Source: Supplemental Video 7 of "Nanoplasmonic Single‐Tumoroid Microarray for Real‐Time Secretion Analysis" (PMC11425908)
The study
The authors place single human colorectal cancer tumoroids (from the HCT116 line or from patients MS, NW and NS) in PDMS microwells on a gold nanohole sensor. They record VEGF-A secretion, size and movement in normoxia, in hypoxia (1% oxygen), or in hypoxia after actinomycin D pre-treatment.

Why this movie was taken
It is one of twelve videos, one per tumoroid type and condition. By its number it shows a patient NW tumoroid in normoxia without drug; the frames do not print patient or condition, so this rests on the caption number. Label-free bright-field, 10× objective, 37 °C, cropped to one microwell unit: a central tumoroid well, joined by micropillar channels to a smaller detection well on each side. The pale vertical band over the left detection well is probably the highlighted spectrometer slit, not a biological signal. There are no fluorescent markers. Images about 10 min apart; printed clock 0 to 20.7 h. Scale bar 100 µm.

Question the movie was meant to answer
How do the size, shape and position of a single tumoroid behave over time in its well under this condition?

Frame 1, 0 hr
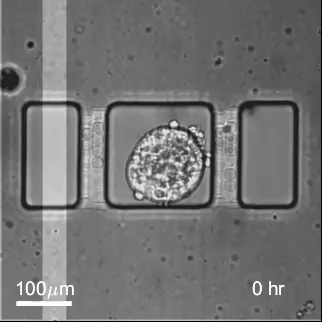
The system is a single colorectal cancer tumoroid, by its caption number from patient NW: a ball of carcinoma cells held together largely by cadherin-based junctions. Its outer cells take up oxygen and nutrients from the medium, and in other spheroids their consumption can leave the core poorer in both. Tumour cells like these secrete VEGF-A, the signal that recruits blood vessels, and raise it when low oxygen stabilises HIF-1α. Here, probably in normoxia without drug, the experiment records baseline behaviour. Secreted protein can diffuse through the micropillar channels to the detection wells, while the cells are kept back; secretion itself is invisible in bright-field.

At the start the tumoroid is compact and slightly oval, about 140 µm across in a well roughly 190 µm wide, so it has room to grow, turn or shift. Its smooth, continuous border suggests a cohesive outer epithelial layer under tension. The mottled interior reflects refraction by many densely packed cells, and no single large lumen is evident. A few rounded, refractile bodies and a small granular clump cling to its surface; they are probably shed or dying cells, though loosely attached living cells are possible. The tumoroid rests against one wall and nearly reaches a channel-side wall, leaving both detection wells free of cells. One frame cannot show viability or movement.

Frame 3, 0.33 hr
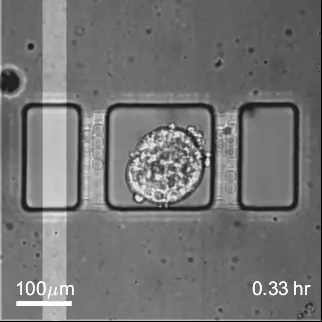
The tumoroid keeps its overall size over these 20 minutes, but it begins to turn slightly counterclockwise and shift toward the left detection well while its surface remodels. Relative to the well, its interior turns about 1–2° and moves 1–2 µm, the top body moves about 3 µm toward the left detection well, and the granular clump moves about 4 µm up and the same way. Cells crawling or pulling at the floor and wall contacts could turn the mass, as could settling after loading; the movie cannot separate these.

On the flank facing the left detection well, the smooth outer border flattens, and by 0.33 h one or two small bodies protrude there. The outer cells may be pulling inward through actomyosin contraction while a neighbour blebs or is squeezed out; a cell already lying above or below could also have rolled into profile.

The rounded body at the top becomes smaller and less round, mostly within the first 10 minutes, as a shrinking or blebbing cell would, though tilting or partial tucking behind the tumoroid would look similar. The interior mottling changes in detail, probably from small cell movements or focus, and no growth is measurable.

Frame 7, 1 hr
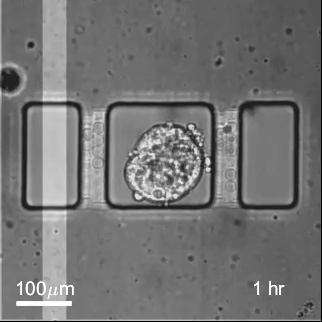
The tumoroid still holds its size while the small counterclockwise turn continues and its outer cells rearrange. Over this interval the interior turns about 2° more and moves 2–3 µm toward the left detection well, and the top body moves with it by 4–5 µm. The lower-flank body moves only 1–2 µm and the lower edge hardly shifts, as expected when the turn and the sideways shift cancel there. A turning mass with a gripping lower contact would look like this, and so would a lean of the upper part over a fixed base.

On the flank facing the left detection well, the lower part now bulges as a rounded lobe below the small attached bodies, leaving a shallow dent there. Uneven cortical tension or a few cells shifting past each other probably shapes this; swelling of that region is also possible.

Inside the lobe, a rounded outline about the size of one cell appears by 0.67–0.83 h and blurs by 1 h, while a similar one near the lower edge, already faintly visible, becomes clearer. These could be rounded cells, vacuoles or small lumens; focus affects them too, so division or death cannot be read from them.

The granular clump resolves into more distinct round bodies. The beads beside the right channel wall merge and reappear about 10–15 µm farther down it, against the turn, as loosely held shed cells or fragments would.

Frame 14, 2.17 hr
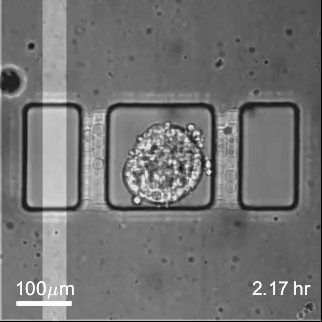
The tumoroid stays cohesive while more of its surface becomes uneven, so outer-layer turnover or rearrangement is spreading without the mass breaking up. On the upper flank facing the left detection well, a new rounded body emerges between 1.34 and 1.67 h and persists, while the once straight border there bows outward and grows knobbly. An outer cell blebbing or being squeezed out could do this, with neighbours keeping the layer sealed; a cell rolling into view would look alike.

The lower-flank body brightens, rounds up and shifts about 4–5 µm toward the near wall, mostly by 1.84 h, as a weakly attached cell would. The counterclockwise turn pauses: the interior shows no net turning, although it drifts 2–3 µm farther toward the left detection well and carries the top body with it, while the granular clump barely moves. Near the lower edge, the single rounded outline loses its clarity and looks granular; remodelling or defocus could explain that, so it is no evidence of division. The outline is about 4–5% larger in area, mostly at the upper shoulder, which cells spreading into free space could produce as well as growth.

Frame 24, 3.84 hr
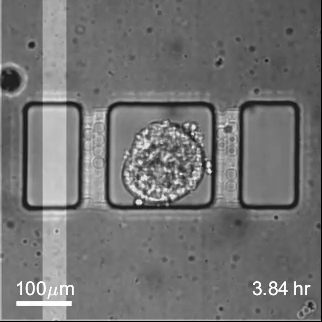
The tumoroid enlarges slightly over these 100 minutes while its outer cells go on remodelling. Its outline gains about 5% in area, mostly where the upper shoulder facing the left detection well advances about 5 µm into free space; flattening or cell redistribution could do this as well as growth. On that flank, one or two small bodies that sat on the border stand several micrometres clear of it by about 3 h and stay there. That fits late-stage extrusion or blebbing better than a cell rolling past, though a hidden tether probably still holds them. On the lower flank facing the right detection well, the border becomes scalloped, as if individual outer cells round up or junctional tension there is uneven.

The lower-flank body shifts gradually by roughly 6 µm, nearly to the wall, and looks less round by 3.84 h, again as a loosely held cell or fragment would. The granular clump changes shape, and the interior turns at most 1–2° farther counterclockwise, close to what can be measured.

Inside, the mottling keeps reshuffling and the rounded outline near the lower edge is lost. Cell movement or focus could cause this; it does not show division or core death.

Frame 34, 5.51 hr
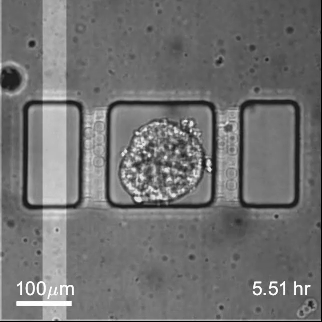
The tumoroid slowly changes shape while staying cohesive. Its lower flank facing the left detection well bulges about 5–6 µm farther into free space over the whole interval, while the opposite flank stays put. Cells probably shift toward the side where neither wall nor attached debris resists them, or cortical tension is lower there. The mass is only about 4% wider, and flattening or slight rolling could produce that too, so growth is not established.

The lower-flank body stops drifting toward the wall. From about 4.7 h it flattens against the tumoroid, and by 5.51 h it merges with the border's outline, slightly farther from the wall. That would fit a living cell re-adhering and spreading, or a fragment being taken in or tucked beneath the bulge. The small bodies higher on that flank remain attached and move outward with it, supporting a tether.

The granular clump shifts about 6 µm toward the top, in the opposite turning sense to the lower-flank body, so local rearrangement fits better than in-plane rotation.

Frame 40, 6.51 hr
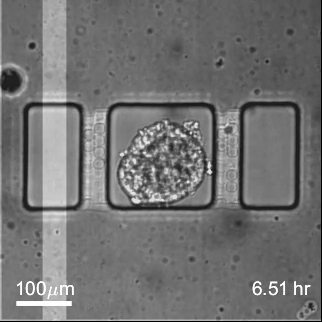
The tumoroid continues to reshape as one cohesive body, and its lower flank facing the left detection well spreads a further 3 µm or so into free space. Above it, the shoulder straightens and becomes knobblier by 6.51 h, giving a blunt, pear-like outline. Cells probably redistribute from shoulder to bulge, or uneven cortical tension pulls one in while the other yields. Width rises about 3% but height barely changes, so flattening or rearrangement explains this as well as growth does.

Relative to the well, the granular clump shifts about 5 µm toward the right channel wall and the lower-flank body about 4 µm toward the left one. The top body also edges rightward by 1–2 µm. The interior turns about 2–3° in the same clockwise sense, so the earlier counterclockwise drift has reversed; widening alone would move some rim bodies this way but would not turn the interior.

The lower-flank body remains a bright, distinct corner, which weakens the earlier idea that it was being absorbed.

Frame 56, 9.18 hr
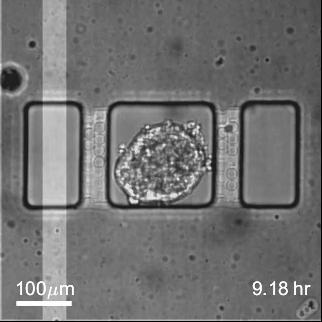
The tumoroid keeps spreading while remaining cohesive, and its clockwise turn continues: the interior rotates about 4° more. The top body and granular clump shift about 5 µm in this sense, the bodies on the flank facing the left detection well lie roughly 8–10 µm higher, mostly by 8.35 h, and the lower-flank body slides about 6 µm along the wall toward the left detection well. Its wall contact therefore slips rather than holding the mass. The same bodies need not all persist, since new ones may join the left-flank group near 8.2 h.

The lower bulge advances about 6 µm farther, but height falls slightly, so cell redistribution or flattening explains this better than growth.

At the right channel wall, a smooth, pale, thin-walled bulge roughly 20 µm across swells beneath the beads between 7.85 and 8.02 h, pushes or draws the beads upward, and is gone by about 8.5 h. A large bleb or a fluid-filled pocket that then collapses would fit; an overlapping layer moving through focus is less likely, because the well walls stay sharp. Just above, a thin outline appears inside the border by 8.35 h and leaves a double contour, perhaps from the same event. The beads regroup and look briefly linked to the tumoroid by a short bridge, so some are probably tethered to it.

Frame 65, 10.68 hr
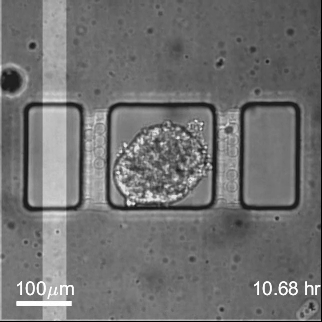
The tumoroid keeps changing shape as a cohesive mass, drawing out slightly between its lower bulge and the granular clump. Its upper-left shoulder flattens into an oblique edge, so the outline becomes more elongated. Width rises only about 3% and height hardly changes, which again fits cells shifting under uneven cortical tension better than growth.

The clump stands about 6 µm farther out and the tumoroid's own border shows beneath it, supporting a loosely tethered mass of shed cells or debris rather than integrated tissue. The lower-flank body slides about 5–6 µm farther along the wall toward the left detection well.

The interior turns another 2–3° clockwise. The left-flank bodies spread out and partly climb, while the channel-side beads slip a few micrometres downward, both in the same sense, but the top body barely moves. The bulk therefore probably turns while the surface slips unevenly over it. The double contour on the right flank gives way to a bead-studded border, making a stable fluid-filled bleb less likely; focus may contribute.

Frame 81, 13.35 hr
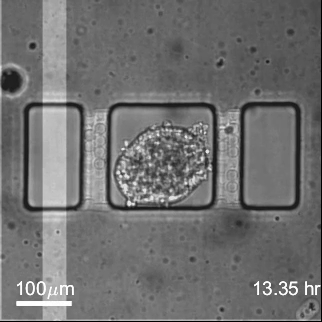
The tumoroid stops spreading: its flank facing the left detection well snaps back about 5–6 µm between 11.35 and 11.5 h, then creeps out again to nearly its former place by 13.35 h. It stays elongated, about 1.2 times longer than wide, so the mass has not rounded up. A retraction within 10 minutes followed by a slow return over about two hours fits a burst of contraction in the outer layer that then relaxes; sudden loss of a contact with the floor or wall could also release it. The interior mottling changes sharply in the same 10 minutes, so cells or the visible layer were displaced too. With no net gain in outline over 2.7 hours, the earlier widening looks more like reshaping than steady growth.

Clockwise turning continues slowly, about 3–4° in the interior. At the rim the left-flank bodies climb about 5 µm, the clump moves about 6–7 µm toward the right channel wall, and the channel-side beads mostly lie lower, while the top body and lower-flank body hardly move. A turn with slipping or partly pinned surface contacts still fits better than rigid rotation.

The clump stays attached as the border beneath it shifts, supporting a tether. The mottling alone does not reveal division or a dying core.

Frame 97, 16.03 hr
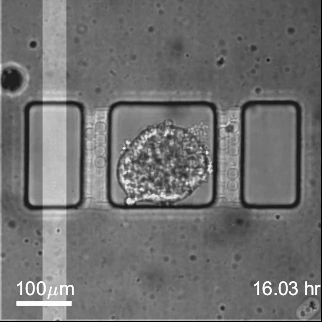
The tumoroid first finishes its clockwise turn and then compacts, partly reversing its earlier spread while staying cohesive. Up to 14.7 h it stays fully spread and its interior turns a further 3–5°, quickest in the last 20 minutes, when focus or cell rearrangement also alters the mottling. The bead on the upper right rim slips down about 5 µm with it and the top body edges the same way, but the left-flank bodies barely move. After 14.7 h the turn stops.

The flank facing the left detection well then retreats about 5 µm, mostly by 15.5 h, while the opposite flank holds its place; width falls roughly 5% over the interval. Actomyosin tension in the outer cells probably draws the bulge back, though rolling or thickening out of plane would also narrow the outline. Cell loss is possible, but no new shedding is evident.

The lower-flank body stays near the wall, rounds up and brightens, sliding about 4 µm outward and back again, while the border beside it withdraws to leave a concave, drawn-out neck. This supports a persistent attachment to the tumoroid and argues further against absorption.

The tumoroid's border becomes a clearer curve beneath the granular clump, which turns paler and finer-grained; fragmentation of shed material or defocus could explain that.

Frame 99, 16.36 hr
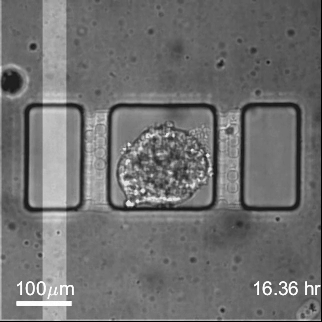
The tumoroid pauses in its compaction over these 20 minutes, keeping its width, place and cohesion; its apparent displacement matches the well's, so it is stage drift. The left-flank bodies, top body and clump keep their positions relative to the well to within about a micrometre or two, so neither retraction of the flank nor the clockwise drift has resumed.

The clearest change is local: just above the lower-flank body, two or three small, rounded, refractile bodies become distinct within the tumoroid's outline, one faintly by 16.19 h and the group clearly by 16.36 h. They could be cells rounding up, blebs or apoptotic fragments in the outer layer where the drawn-out neck is strained, but vacuoles, or existing structures coming into focus, would look alike. Their appearance does not establish death or division.

The lower-flank body stays attached by its neck and becomes slightly more angular, consistent with a continuing mechanical link to the tumoroid.

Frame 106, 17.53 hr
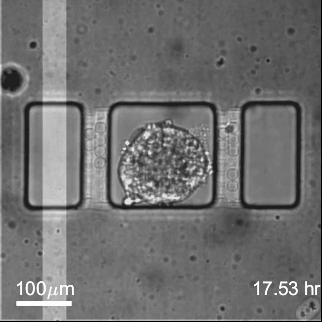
The tumoroid resumes rounding up as one cohesive body. Its flank facing the left detection well draws in by roughly 2–3 µm, while the oblique shoulder above bows outward, so the outline becomes more nearly circular. Cortical tension and cell-cell adhesion probably even out the surface, moving material from bulge to shoulder; slight rolling could contribute, and neither growth nor cell loss is needed.

At the shoulder, a thin, smooth crescent separates the outer border from the refractile cells beneath by 17.53 h, developing mostly in the last 10–20 minutes. A spreading outer cell, broad bleb or fluid-filled gap could form it, as could an overlapping layer coming into focus.

The lower-flank body shifts about 3 µm toward the left wall as the border withdraws, leaving a clearer neck that supports continued tethering. The refractile bodies above it lose their distinct grouping by about 17 h, so they were transient or focus-dependent, not evidence of progressive fragmentation. The upper left-flank body is carried about 5 µm outward by the bowing shoulder rather than along the rim, and the interior shows no net turn, so clockwise turning has not resumed.

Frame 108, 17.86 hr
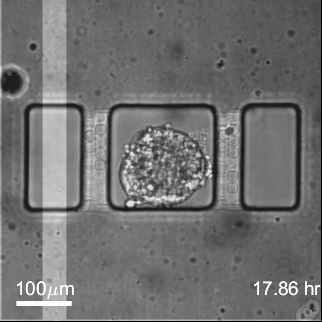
The tumoroid keeps drawing in, while outer cells on its upper-left shoulder become more disorderly. The flank facing the left detection well retreats about another 3 µm. The lower-flank body moves about 4 µm with it, away from the channel-side wall and reversing its earlier shift, which strengthens the case for a tether that pulls it as the outer layer tightens.

At the shoulder, a group of small rounded bodies becomes distinct beside the existing flank bodies, mostly in the last 10 minutes. They indent the border and cut across the lower part of the smooth crescent, leaving a shorter pale cap above. Outer cells blebbing, rounding up or starting to be squeezed out could do this; cells rolling into profile would look similar. The crescent's rapid change argues against a stable, evenly spreading layer.

One round, bright body also sharpens inside the lower-left region. It could be a rounded cell, vacuole or focus change, so neither division nor death can be read from it.

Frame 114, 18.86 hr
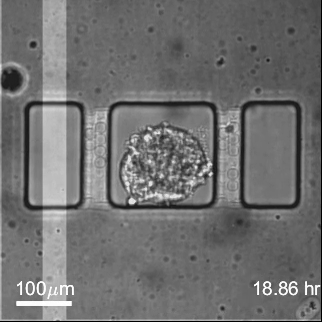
The tumoroid's retraction pauses while outer-cell disorder spreads over its upper-left shoulder. The flank facing the left detection well holds its place over this hour. By about 18.2 h the pale, smooth cap is gone and several rounded bodies replace it, the uppermost ring-like from 18.36 h, with a notch below them. Outer cells probably bleb, round up or start to be extruded there. Their persistence makes a passing focus change less likely, but death is not established.

The top body shifts about 5 µm toward this shoulder, against the earlier clockwise sense, so uneven local tension fits better than whole-tumoroid turning.

The lower flank facing the right detection well flattens, leaving the channel-side beads as a pointed corner; their attachment may hold that edge as neighbouring cells pull inward. The lower-flank body stays tethered and rounds up. The bright interior body persists until about 18.7 h, then loses clarity without showing division. The granular clump thins and pales, through dispersal or defocus.

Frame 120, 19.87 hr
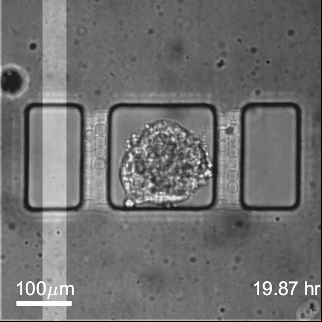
The tumoroid breaks its near-round outline by pushing its top out as a dome, still cohesive. Relative to the well, the upper border advances roughly 10 µm into free space, mostly after 19.4 h, while width barely changes and the lower border stays near the wall. Growth is too slow to do this within an hour. Cells are more likely displaced upward where cortical tension yields while neighbouring regions contract, although rolling or a layer sliding into profile could also contribute. The border flattens or dips on both sides of the dome.

On the upper-left shoulder, the dome's edge now runs inside the cluster of rounded bodies, leaving them perched outside a notch. This strengthens the case for extrusion or persistent blebbing, but they remain attached and their death is not shown. The old top body loses its separate profile as the border rises past it, so it may be overlapped or taken into the surface.

The lower-flank body slides about 4–5 µm toward the left detection well while that flank holds still, so its tether allows some slack.

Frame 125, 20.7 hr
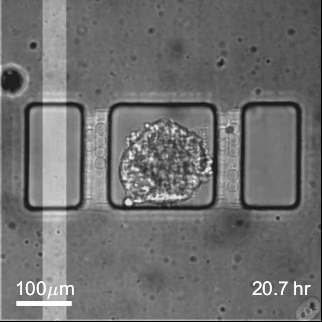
The tumoroid keeps its dome but sharpens it into a blunt peak, and its advance slows to 2–3 µm at most. A smooth, pale cap rises about 5 µm above the granular cells at 20.03 h and is largely gone or filled by 20.2 h. A broad bleb that cells or cytoplasm then entered would fit; an overlapping layer passing through focus also could. The peak's straight flanks suggest tension in the outer cells on both sides.

The shoulder bodies stay attached, so extrusion, if under way, is not completed. The lower-flank body rounds up, still tethered near the wall. Inside the lower-left region, curved bright outlines become distinct from 20.37 h; rounded cells, vacuoles, small lumens or focus could explain them.

Over 20.7 hours the tumoroid remains one cohesive, active mass against the lower wall. Its interior turned about 4–5° counterclockwise in the first 4 h and about 15–18° clockwise between 5.5 and 14.7 h, then nearly stopped. Its outline ends roughly 10% wider and 15% larger in area than at the start, below its peak at about 14–15 h, consistent with modest growth or flattening, which this single view cannot separate.

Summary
This presumed patient NW tumoroid is a cohesive ball of carcinoma cells, probably held together by cadherin-based junctions and shaped by actomyosin tension in its outer cells. Its VEGF-A secretion cannot be seen in bright-field.

At 0 h the tumoroid is compact, smooth-edged and about 140 µm across. Over the first 4 h its surface becomes knobbly, it turns about 4–5° counterclockwise, and its outline gains roughly 10% in area as the upper shoulder and left flank spread. From about 4 to 10.7 h it spreads toward the left detection well to roughly 170–175 µm wide with little gain in height, so flattening or cell redistribution probably contributes. Its interior meanwhile reverses and turns clockwise, about 15–18° between 5.5 and 14.7 h, then nearly stops. The left flank snaps back 5–6 µm at 11.5 h and re-extends; the tumoroid stays elongated until about 14.7 h, then compacts and rounds up through 17.9 h while the lower-flank body stays tethered near the wall. From 17.5 h rounded bodies gather at the upper-left shoulder, and between 19.4 and 20.7 h the top rises as a blunt peak. Throughout, the tumoroid stays cohesive and the detection wells stay free of visible cells.

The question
The movie answers the question partly. Position is the clearest: the tumoroid stays against the lower wall of its well from 0 to 20.7 h. The centre of its outline shifts up to about 12 µm toward the left detection well by 10.7 h and ends about 9 µm from where it began, after stage drift is discounted. It also turns, first one way and then the other. Shape changes clearly, from smooth and slightly oval (0 h) to elongated (10.68–14.7 h), near-round (17.53 h) and peaked (20.7 h). Projected area rises about 24% by 14–15 h, then partly falls; the final outline is roughly 10% larger in width and height and 15% in area. Modest growth is possible, but one focal plane cannot separate it from flattening or rolling. A single tumoroid cannot show what normoxia causes. In the companion movie captioned as the hypoxic NW tumoroid, the mass also turns and roughens, and it leaves the lower wall between about 4 and 6 h, so none of these behaviours is specific to normoxia.

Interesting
1. The outer layer loses its smooth border, and shoulder bodies gather without visibly detaching (17.86–20.7 h). This could be stalled extrusion, blebbing or apoptosis. I am fairly sure of the roughening, unsure of its cause. Confocal imaging with a membrane label and a caspase-3/7 reporter would separate these.

2. The tumoroid reverses its turn. The top body and granular clump go counterclockwise with the interior at first; during the clockwise phase the lower-flank body slides about 15–20 µm along the wall, while the top body follows by less than 10 µm. The bulk probably turns while surface cells slip or stay pinned. Small, flat colonies of T84 colon carcinoma cells rotate collectively in a persistent direction [PMC9943890], so active cell crawling is a candidate; uneven spreading, contraction or flow in the well could also turn the mass. I am fairly sure of the turn, unsure of its driver. Nuclear tracking in 3D, with the wall coating varied and myosin inhibited, would test this.

3. The outline changes in abrupt steps: a pale bulge at the right channel wall that lasts about half an hour (8.0–8.5 h), a retraction within 10 minutes (11.5 h), and a top that protrudes within about an hour (from 19.4 h). Bursts of contraction with local blebbing could drive these; rolling or loss of a contact could mimic them. My confidence in the mechanism is low. Myosin imaging, blebbistatin and 3D volume measurements at shorter intervals, repeated across tumoroids, would test it.

